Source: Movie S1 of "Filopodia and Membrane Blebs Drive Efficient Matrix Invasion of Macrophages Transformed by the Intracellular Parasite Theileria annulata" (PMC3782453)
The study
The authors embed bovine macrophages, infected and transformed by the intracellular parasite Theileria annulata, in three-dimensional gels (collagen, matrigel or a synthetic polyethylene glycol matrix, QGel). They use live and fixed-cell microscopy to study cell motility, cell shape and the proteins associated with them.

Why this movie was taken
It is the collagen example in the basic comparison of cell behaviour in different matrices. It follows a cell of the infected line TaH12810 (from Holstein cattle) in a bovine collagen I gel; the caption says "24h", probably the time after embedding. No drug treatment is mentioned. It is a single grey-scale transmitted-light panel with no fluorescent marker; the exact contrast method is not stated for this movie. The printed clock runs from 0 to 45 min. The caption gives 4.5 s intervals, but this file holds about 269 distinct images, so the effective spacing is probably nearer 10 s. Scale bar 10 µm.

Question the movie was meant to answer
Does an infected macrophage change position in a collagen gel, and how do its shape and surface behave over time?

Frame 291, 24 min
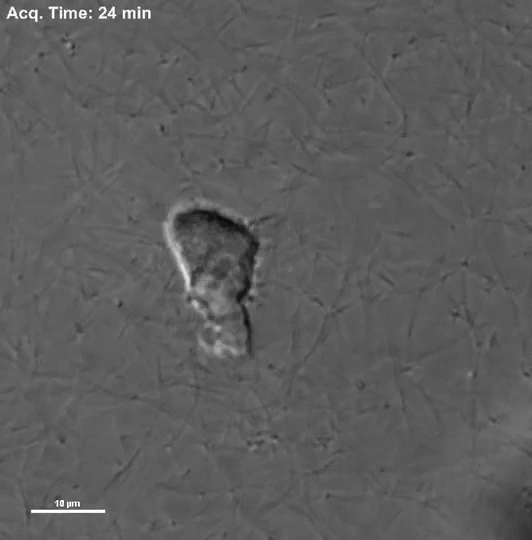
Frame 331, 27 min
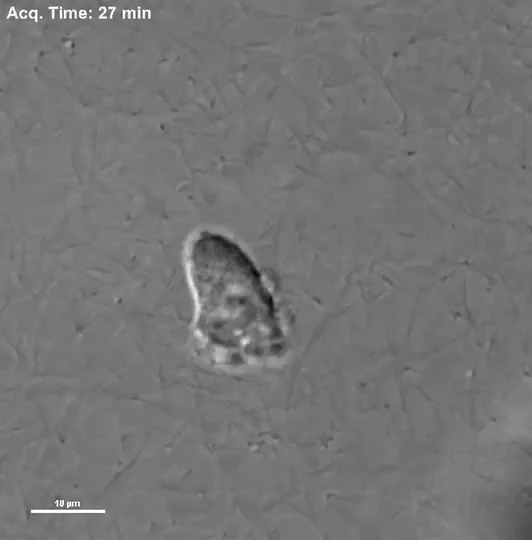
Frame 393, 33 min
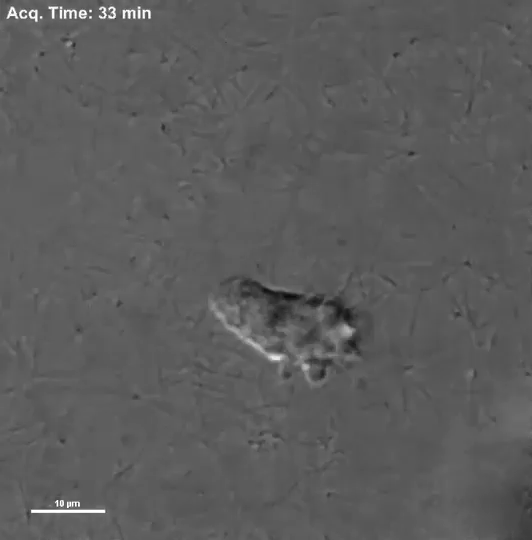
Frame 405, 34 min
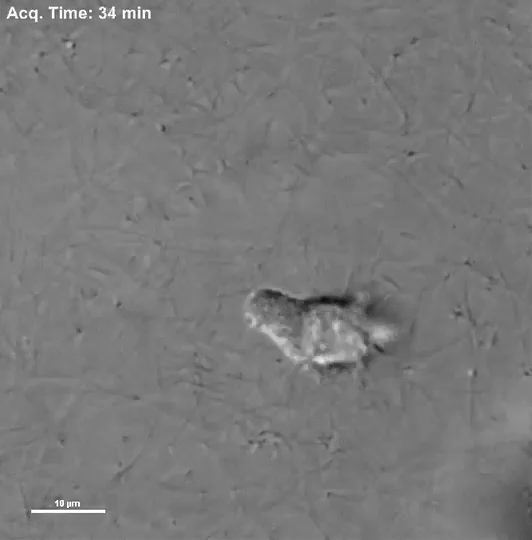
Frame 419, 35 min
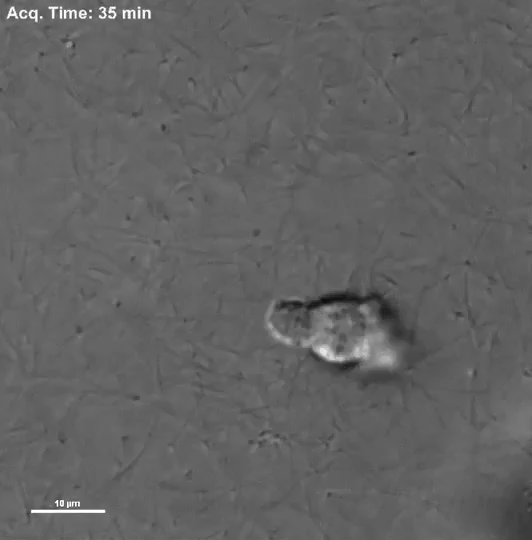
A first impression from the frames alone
The collagen strand that the cell pulls hardest while nearly stationary lies where the next lasting front forms. In the close-ups around 22–24 min a thin, straighter line appears between the cell flank, the dark knot and the branch point of the long fibril, and the knot shifts toward the cell. The cell then withdraws from that side and pushes a lobe elsewhere, but the strand stays pulled. From about 26–33 min protrusion returns to this flank and the body follows it past the branch point. Known biology: cells can use stiff or tensed fibrils for contact guidance and mechanosensing. Inference: a retained grip may load a fibril, and the loaded fibril then biases which later protrusion is stabilised, so the matrix stores a direction while the membrane front is elsewhere. One event in one cell could be coincidence.

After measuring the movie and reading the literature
Infected macrophage pulls collagen on several sides
In the one cell filmed, a parasite-transformed macrophage crawling in collagen draws in fibres on several sides and they spring back after it leaves, but how hard a spot is pulled did not foretell where the cell went next.

The test this claim needs, cutting or pulling a fibril in many cells, cannot be run here, and the substitutes came out against it. This is one event in one cell.

The first half of the reader's account is in the pixels. A dark knot of collagen to the right of the cell moves towards it, and a thin line between flank and knot stands out in frames 261-285. The knot stays displaced while the cell sends a lobe downward, and the body later covers the site. The shift survives background subtraction, and fibrils on opposite sides move in opposite directions.

Is it the hardest-pulled strand? That depends on the unloaded reference. Against images taken after the cell left, the knot patch ranks first in 3 of 5 trackable frames and third in the other 2. Against images taken before it came, it ranks 6th to 11th of 121-155 patches in three frames, and a patch by the opposite flank moves 6-7 px against the knot's 5. It is among the most displaced spots, not reliably the most.

About 3 px of the shift accrues at frames 153-207, before the stated window, as the cell nears, and the peak comes once the front has returned close by. Against my reading, the knot-side sector is the highest at frames 300-320 with the late reference, before the knot is covered. Yet the next advance lies mostly lower-right and down, hardly in the knot's own sector.

Across the movie pull does not predict advance. By sector the mean correlation is -0.04 to -0.10 in 33 overlapping windows, while recent travel gives 0.58-0.59. By patch, with distance removed, AUC is 0.38-0.48, while nearness gives 0.59-0.81.

After the cell has gone, 68 of 70 pulled patches are within 1.5 px of their start, no worse than unpulled ones; the knot is within about 0.6 px. That argues against a lasting stored displacement, not against a transient load.

The best reading is ordinary: the cell hauls in gel on several sides, more where it is near, and the gel recoils. Far-field patches also average 0.5 px inward, so the weakest sectors may not be pulled at all. Contractility and adhesion are inferred; a grip on a single fibril is not excluded.

Repetition is untestable: the three other movies opened are matrigel without visible fibrils. In the text and figures examined, the source paper does not report matrix displacement. The nearest paper shows collagen displacement at both ends of migrating cancer cells; what is left as new is this cell type, n = 1.

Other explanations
(1) Loaded strand steers the next front. For: the strand is displaced before the body passes it, stays displaced during the lobe, and ranks first with the late reference in 3 of 5 frames. Against: rank 6-11 with the early reference, opposite flank displaced as much or more, no prediction at sector or patch scale, front area mostly outside the knot sector. About 7%. (2) Focus change or drift. For: field shifts of 1-2 px, brightness flicker, far-field inward bias 0.5 px. Against: the knot shift survives background subtraction and opposite sides move in opposite directions. About 3% for the knot shift; about 30% for part of the line's sharper look. (3) The thin line is a filopodium or retraction fibre, not collagen: these cells make long filopodia; transmitted light cannot separate them. It changes the line's identity, not the verdict. (4) Fibrils guide passively as existing tracks regardless of load: untested here, about 10%.

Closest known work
Nearest: PMC9098560 (opened), fibre displacement maps round single bladder cancer cells migrating in 3D collagen, large at both front and rear, falling with distance. Same kind of result; different cell, larger (several µm), over 10 min steps. Left as new: the same kind of behaviour, with recoil, in one Theileria-transformed macrophage. Also opened: PMC6478854, macrophages migrate towards external dynamic collagen pulling, alignment neither required nor sufficient; the pull is not the cell's own. PMC6946139, matrix beads move towards retracting endothelial protrusions. PMC4589685, 3D fibre alignment predicts motility; suggests that pulling and aligning may reinforce polarity. PMC6980736, model in which protrusions adhere, probe, mature and contract. PMC2987823, the same group's infected macrophages in collagen, blebs and ROCK; no fibre displacement in the passages read. PMC12557527 (not opened; title and opening), traction on single fibres.

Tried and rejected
Drift by phase correlation in two regions: 1-2 px, so displacements were background-subtracted. Early and late references both used; patch rankings differ between them and both are reported. Prediction at 40, 60, 80 frames by sector with rotation and time-permutation nulls and a positive control, and at 40, 80, 120 frames by patch with distance adjusted: no positive signal; AUC below 0.5 and past advance to present pull (r -0.21) hint at a weak inverse relation, not pursued. Recoil tested at the knot and at 70 patches. Tracking fails once the cell covers the knot (match below 0.6 from about frame 348). Searches found no direct test of self-loaded fibres steering immune cells.

